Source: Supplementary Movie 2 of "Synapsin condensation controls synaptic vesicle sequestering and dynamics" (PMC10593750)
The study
The authors use fast single-molecule tracking, in condensates reconstituted from purified synapsin 1 and native synaptic vesicles and in living neurons, to ask how vesicles and the vesicle-associated protein synapsin 1 are held and move at synaptic boutons along axons.

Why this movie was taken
It is the example of two-colour single-molecule tracking in live cultured mouse hippocampal neurons (14 days in culture, 37 °C) co-transfected with two constructs. Top left, greyscale: Halo7-synapsin 1 labelled sparsely with the dye JF635. Top right, greyscale: synaptophysin-mEos3.2, a synaptic vesicle membrane protein used as a vesicle marker. Bottom: reconstructions of all localizations, synapsin 1 in magenta (left) and synaptophysin in cyan (right). In the top panels, bright spots are fluorescent signal from the labelled proteins. The methods say the two channels were tracked one after the other at 100 Hz under HiLo illumination, so the same clock time need not mean simultaneous imaging. Printed clock 0.00 to 10.00 s; scale bar 1 µm.

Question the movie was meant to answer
Where along the axon are single synapsin 1 and synaptophysin molecules found, and how do they move?

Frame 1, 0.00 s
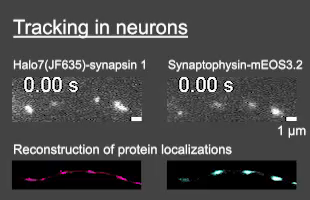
The axon of this hippocampal neuron carries boutons, swellings where synaptic vesicles gather in clusters and stay available for release. Synaptophysin spans the vesicle membrane, so its motion mostly reports whole vesicles. Synapsin 1 is a soluble phosphoprotein that binds vesicle surfaces reversibly. In other work it condenses with vesicles through its disordered region, and phosphorylation during activity loosens it from them [PMC8002314; PMC4705275]. A cluster must therefore hold vesicles together yet let them move, and tracking asks how freely each partner moves inside boutons and between them.

At the start, labelled synapsin sits in about four separate patches along the axon, and synaptophysin occupies a similar row, with its strongest signal in the bouton at one end. The larger, brighter patches probably contain several molecules, so a single frame says little about mobility.

The reconstructions pool localizations over the recording rather than show this instant. Synaptophysin concentrates in three dense boutons and a weaker one, with a further small site where the axon leaves the field about 1.5 µm beyond the end bouton, and little between them. Synapsin is enriched at matching sites but also traces a thin, nearly continuous line along the shaft. This suggests that some synapsin travels between boutons unbound, while most vesicles stay clustered, although sampling and expression could differ between the two proteins.

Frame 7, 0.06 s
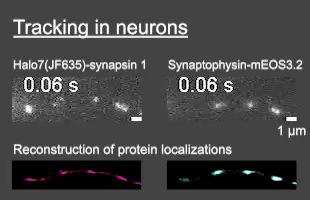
Over these 60 ms, most of the labelled synapsin and synaptophysin stays in place at the boutons. A small soluble protein diffusing freely at several µm²/s would typically spread more than half a micrometre along the axon in this time. The compact synapsin spot near the middle shifts only about 0.1 µm, a real but small movement, since localization error at this brightness is probably a few hundredths of a micrometre. The bright patches at either end also hold their positions. This synapsin is therefore probably bound to clustered vesicles, although a patch of several molecules could hide exchange within it.

Synapsin in the faint bouton behaves differently: its signal nearly vanishes, then returns as two dim spots slightly apart. Either mobile molecules are passing through or dyes are blinking, and the frames cannot tell which.

Synaptophysin remains in three boutons, but the weakest has lost its spot within 20 ms. Blinking or bleaching of mEos3.2 explains this as well as vesicle departure, since no spot is seen travelling away.

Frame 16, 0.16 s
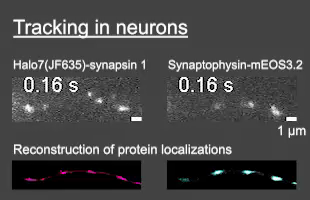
Synapsin keeps shuffling inside the boutons while staying within them. The single spot near the middle moves back and forth along the axon by about 0.3 µm without a steady direction, more than the 0.1 µm noted earlier. This suggests synapsin confined to a vesicle cluster, perhaps by binding and rebinding vesicles, rather than fixed in place; localization error is too small to account for it. The patches at either end alternate between round and elongated, probably as several molecules move or blink.

A second synapsin spot emerges about 1 µm from the middle one by 0.12 s and holds still to 0.16 s. It seems to lie slightly off the axon's reconstructed line, so it may belong to another process. Synapsin in the faint bouton fades by 0.12 s, and a dim spot later appears nearer the neighbouring end bouton. Travel along the shaft would fit, but no continuous track links them.

Synaptophysin stays in its three boutons, only fluctuating in brightness and shape, so no vesicle visibly moves between boutons.

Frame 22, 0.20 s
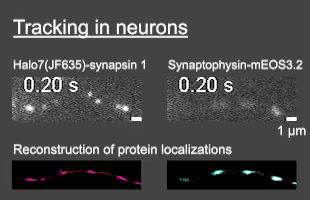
Synapsin is probably exchanging with the axon shaft while its bound fraction stays put. A faint signal lies between the middle spot and the end bouton at 0.16 s. A faint extension then reaches from that bouton at 0.18 s, and a separate dim spot sits about 0.7 µm from its bright core at 0.20 s. If these are one molecule, it approached the bouton in steps of about half a micrometre per 20 ms. That is too fast for motor transport but plausible for unbound synapsin diffusing in before capture by vesicles. Blinking of different molecules could produce the same sequence.

The middle synapsin shifts only about 0.1–0.2 µm, and its neighbour about 1 µm away stays still, so both appear tethered. The dim synapsin near the opposite end bouton also lingers, suggesting a brief stop there.

Synaptophysin fades to haze in two boutons by 0.20 s and persists in the end one. No spot is seen leaving, so mEos3.2 blinking or bleaching is likelier than vesicle dispersal.

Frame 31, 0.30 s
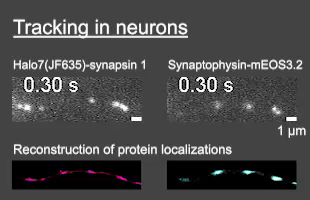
Bound synapsin still explores its bouton without leaving it. The middle molecule drifts about 0.4 µm along the axon by 0.24 s, then nearly stops, disappears at 0.28 s and reappears by 0.30 s within about 0.2 µm. Dye blinking is the simplest reading, though a different molecule could have arrived. Its neighbour stays in place until 0.24 s and is gone from 0.26 s without a visible departure, so bleaching or blinking fits as well as unbinding.

In the bright bouton nearest the middle spot, synapsin resolves into two spots up to 1 µm apart at 0.26 s, so its patch holds at least two molecules. The dim synapsin beside the opposite end bouton lingers, ending slightly closer to it, which fits slow or transient binding better than free diffusion. On that bouton's far side another synapsin molecule appears where the axon enters the field at 0.26 s, and by 0.30 s a spot sits about 0.7 µm from the bouton. It may be soluble synapsin approaching the cluster, although the signal is dim and smeared at 0.28 s.

Synaptophysin returns in the two hazy boutons, becoming compact spots by 0.30 s. This recovery strengthens the case for fluctuating fluorophores or focus over vesicle dispersal, and no vesicle visibly crosses between boutons.

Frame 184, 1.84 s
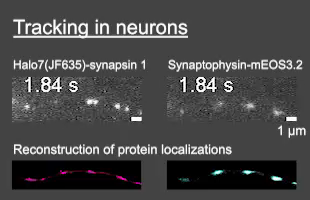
Labelled synapsin now travels between boutons through the axon shaft. One molecule separates from the end bouton by 0.74 s, and from 0.76 to 0.88 s it can be followed in every frame over about 2 µm to the middle bouton. That is roughly 17 µm/s, far beyond a motor, while its steps of up to 0.6 µm per 20 ms fit diffusion at a few µm²/s. It is therefore probably unbound synapsin, which the vesicles of the next bouton then capture.

As it arrives, a molecule already at the middle bouton leaves on the other side, pauses about 1.6 µm along the shaft from 0.90 to 1.20 s, then returns. Synapsin can thus linger outside the main vesicle clusters. From 1.62 to 1.80 s one spot again sits roughly 0.9–1.4 µm from the middle bouton toward the end bouton, and is only 0.6 µm from its partner at 1.84 s. Where spots overlap, molecules could swap identity.

The end bouton is left with two spots about 0.9 µm apart, the outer nearly fixed from about 1 s and the inner from about 1.4 s, as expected if tethered. Fewer synapsin molecules glow in the opposite end bouton, probably partly through bleaching.

Synaptophysin flickers at the same sites, including a weak fourth one matching that dimmer synapsin bouton, so the vesicle clusters themselves hold position over 1.5 s.

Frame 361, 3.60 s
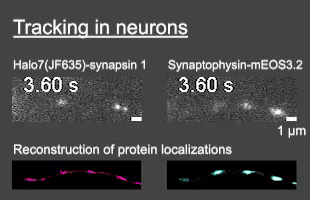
A synapsin molecule crosses from one bouton to the next and stays. Between 2.28 and 2.50 s it leaves the middle bouton and covers about 2.5 µm to the faint bouton, visible in every frame. Its steps, mostly 0.1–0.4 µm per 20 ms, are again too fast for a motor and fit diffusion at a few µm²/s, so soluble synapsin probably escaped one vesicle cluster and was caught by another. It remains there to 3.60 s but is not fixed: it wanders over more than 1 µm, for example out by about half a micrometre at 3.52 s and back by 3.60 s. This looks like motion confined by the cluster, perhaps through repeated rebinding.

Synapsin at the end bouton behaves oppositely. Its two spots, about 0.8 µm apart, hold position within a few hundredths of a micrometre from 1.84 s, so they are probably the same molecules, bound tightly for over a second.

The last synapsin in the opposite end bouton, equally still, vanishes in one step just after 2.56 s, as bleaching would do. The middle bouton loses its signal partly through the visible departure, with a dimmer spot fading by about 2.65 s. A brief spot at 3.48 s lies off the axon's path.

Synaptophysin persists at its three main boutons despite flicker, so vesicle clusters remain where synapsin labelling has gone.

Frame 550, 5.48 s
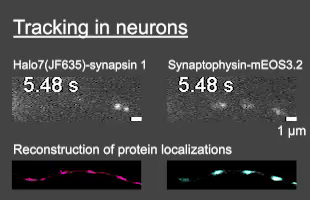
Synapsin at the end bouton switches between fixed and roaming states. The outer spot stays within about 0.1 µm throughout. The inner one is equally fixed until 4.10 s, then is replaced by a dimmer spot that roams about 1 µm and often merges with the outer one. From about 5.04 s a spot again sits within 0.1 µm of the original inner position, about 0.8–0.9 µm from its partner, to 5.48 s. One molecule may have unbound from vesicles, explored the cluster and rebound. Bleaching and replacement by another molecule fit equally well, but the return to the same place suggests a preferred binding site. The inner spot's absence at 5.24 s, over by 5.26 s, is probably blinking.

Synapsin in the faint bouton keeps wandering, joined by dimmer signal, until about 4.6 s and then disappears through bleaching or departure. Synapsin reappears at the middle bouton from 4.76 s, dim and ranging over about 0.7–1 µm as if weakly held, and is gone by 5.48 s.

Synaptophysin still marks the same boutons, but a weak spot lies between two of them at 5.22–5.26 s, shifting about 0.2 µm back and forth before vanishing. It may be a vesicle, or synaptophysin in the axon's surface membrane, outside the clusters. Three frames cannot establish transport.

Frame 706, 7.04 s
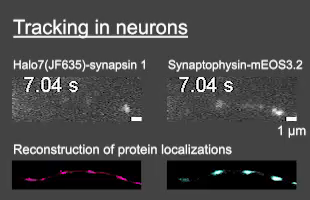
Synapsin now shows tight and loose holding side by side. At the faint bouton a bright molecule appears at 5.74 s, stays within about 0.02 µm for 0.4 s and disappears after 6.14 s, so it was probably bound to a stationary vesicle or scaffold. A spot seen nearby from 6.24 to 6.36 s moves, perhaps the same molecule after release.

At the end bouton, the outer molecule stays within about 0.2 µm of its 5.48 s position. A second one escapes briefly: from 5.76 s it jumps outward to a site about 1.5 µm away at the edge of the field and is back by about 5.86 s, too fast for a motor and probably a diffusive excursion. Later an inner molecule lies about 1.5 µm from the outer one at 6.76 s, approaches, and merges with it at 6.94 s as the remaining spot brightens, so it probably overlaps its partner rather than bleaching. Synapsin also lights up in the opposite end bouton from 6.46 to 6.66 s, wandering about half a micrometre.

Synaptophysin keeps its main clusters but also appears in the shaft: a spot about 1.5 µm inside the end bouton hardly moves from 6.54 to 6.64 s, and three spots span about 1.8 µm around the neighbouring bouton at 6.82 s. These may be vesicles held outside the clusters or synaptophysin in the axon's surface membrane. No continuous track shows vesicle transport.

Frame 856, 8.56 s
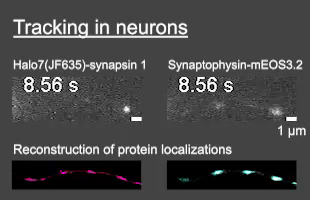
The end bouton keeps one synapsin molecule almost fixed while another roams around it. The outer spot lies within about 0.1 µm of its 7.04 s position and barely moves from 8.44 to 8.56 s, extending the case for long binding to vesicles. The inner molecule is seen about 1.3 µm away at 7.16 s, merges back within 0.1 s, then holds about 0.9 µm away from 7.52 to 7.86 s before merging again by 8.34 s. A spot half a micrometre outward at 8.38–8.40 s may be the same molecule. While merged, the shared spot is brighter, as expected if both are still there.

The opposite end bouton regains synapsin at 7.84 s. This molecule wanders over about 1.2 µm until about 8.24 s, so it is loosely confined rather than fixed. A spot there at 8.38–8.42 s and another in the faint bouton at the same moment are brief visits or blinking.

Synaptophysin keeps its main clusters. The bouton where synapsin is faint resolves into two spots about 0.7 µm apart at 8.36–8.40 s, probably separate vesicles within one cluster. In the shaft, about 1.2–1.5 µm inside the end bouton, a weak spot lights up at least four times, including 7.24–7.44 and 8.44–8.52 s, always within about 0.4 µm. This looks like a vesicle, or surface synaptophysin, held outside the cluster and blinking rather than travelling.

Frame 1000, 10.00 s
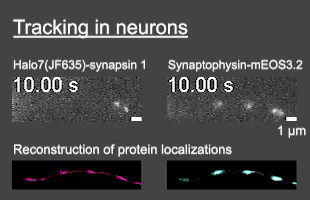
By the end, the end bouton is still retaining synapsin while letting it move within the vesicle cluster. The outer molecule stays within about 0.1 µm of its 8.56 s position, while the inner one ranges between roughly 0.5 and 1 µm from it from 9.68 to 10.00 s, returning repeatedly rather than drifting away. Along the axon, both lie within about half a micrometre of the synaptophysin cluster's centre, so tight and looser binding within the same cluster probably coexist, unless new molecules replaced old ones.

The faint bouton also holds synapsin again, as a dim spot that stays within about 0.1 µm from 8.76 to about 9.06 s and shows briefly again near 9.3 s. This fits a bound stay of a few tenths of a second with blinking.

Synaptophysin still marks the three main boutons, and the weak fourth lights up at 9.68 and 9.92 s. The spot between the last two boutons keeps reappearing in the same place, at 8.94–9.00, 9.34–9.40 and 9.70–9.74 s, which supports a blinking vesicle or surface molecule held there over one in transit.

Over these 10 s, then, vesicle clusters stay put while synapsin combines retention for seconds, confined movement, and occasional fast crossings of the shaft from one bouton to the next, which the tracks near 0.8 and 2.4 s show.

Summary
Axonal boutons keep synaptic vesicles in clusters that stay in place, while synapsin 1 binds those vesicles reversibly. In other work synapsin condenses with vesicles [PMC8002314], which could explain how a cluster both holds and exchanges molecules. Synaptophysin flickered but marked the same three main boutons, and a weaker fourth, from 0.00 to 10.00 s. Synapsin started at about four sites and then showed three behaviours. Some spots barely moved: at the end bouton an outer spot kept its place within 0.1–0.2 µm from about 1 s to 10.00 s, an inner one was fixed from about 1.4 to 4.10 s, and the last spot in the opposite end bouton was fixed until it vanished just after 2.56 s. Others wandered about 1 µm within a bouton. A few crossed the shaft: from the end to the middle bouton (about 2 µm, 0.76–0.88 s) and from the middle to the faint bouton (about 2.5 µm, 2.28–2.50 s). Synapsin is therefore probably held for seconds by clustered vesicles, yet escapes, diffuses and is recaptured within a fraction of a second. Blinking, bleaching and identity swaps between overlapping spots limit each of these readings.

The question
The movie largely answers this for synapsin. Location is clear: both proteins concentrate at boutons, as the reconstructions and the frames at 0.00, 1.84 and 10.00 s show, and synapsin also traces the shaft, where synaptophysin is sparse. Synapsin motion ranges from fixed (scatter of a few hundredths of a micrometre) through confined wandering (faint bouton, 2.50–4.6 s; opposite end bouton, 7.84–8.24 s) to crossings at 11–17 µm/s. The crossings are too fast for motors, and their steps correspond to roughly 3–5 µm²/s, although two selected tracks give no population value or bound fraction. Synaptophysin stays clustered, but its overlapping, flickering spots hide most motion of single vesicles, and no vesicle was followed between boutons. Sequential channels cannot show the two proteins moving together.

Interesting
At the end bouton the fixed inner synapsin gives way to a roaming spot at 4.10 s, and a fixed spot returns within 0.1 µm of the same place by about 5.04 s. One molecule may switch between bound and mobile states at a preferred site, but bleaching and replacement fit too (low confidence). More photostable labels, or lower laser power, would separate these.

A synaptophysin spot in the shaft about 1.2–1.5 µm inside the end bouton lights up repeatedly from 6.54 to 9.74 s, always within about 0.4 µm. It may be a vesicle held outside the cluster or surface synaptophysin (moderate confidence that the site is stationary, low in its identity). A label confined to vesicle interiors would distinguish them.

The opposite end bouton had bright synapsin at 0.00 s but the weak fourth synaptophysin cluster. The synapsin reconstruction adds a hotspot about 1.2 µm from it, where synaptophysin is scarce and a dim spot lingered around 0.20 s. Synapsin may pause there on actin, which it binds in other work [PMC12436662], or on a few unlabelled vesicles (moderate confidence in the hotspot, low in the cause). Sparse labelling could also skew the ratio. Actin disruption and a second vesicle marker would test this.

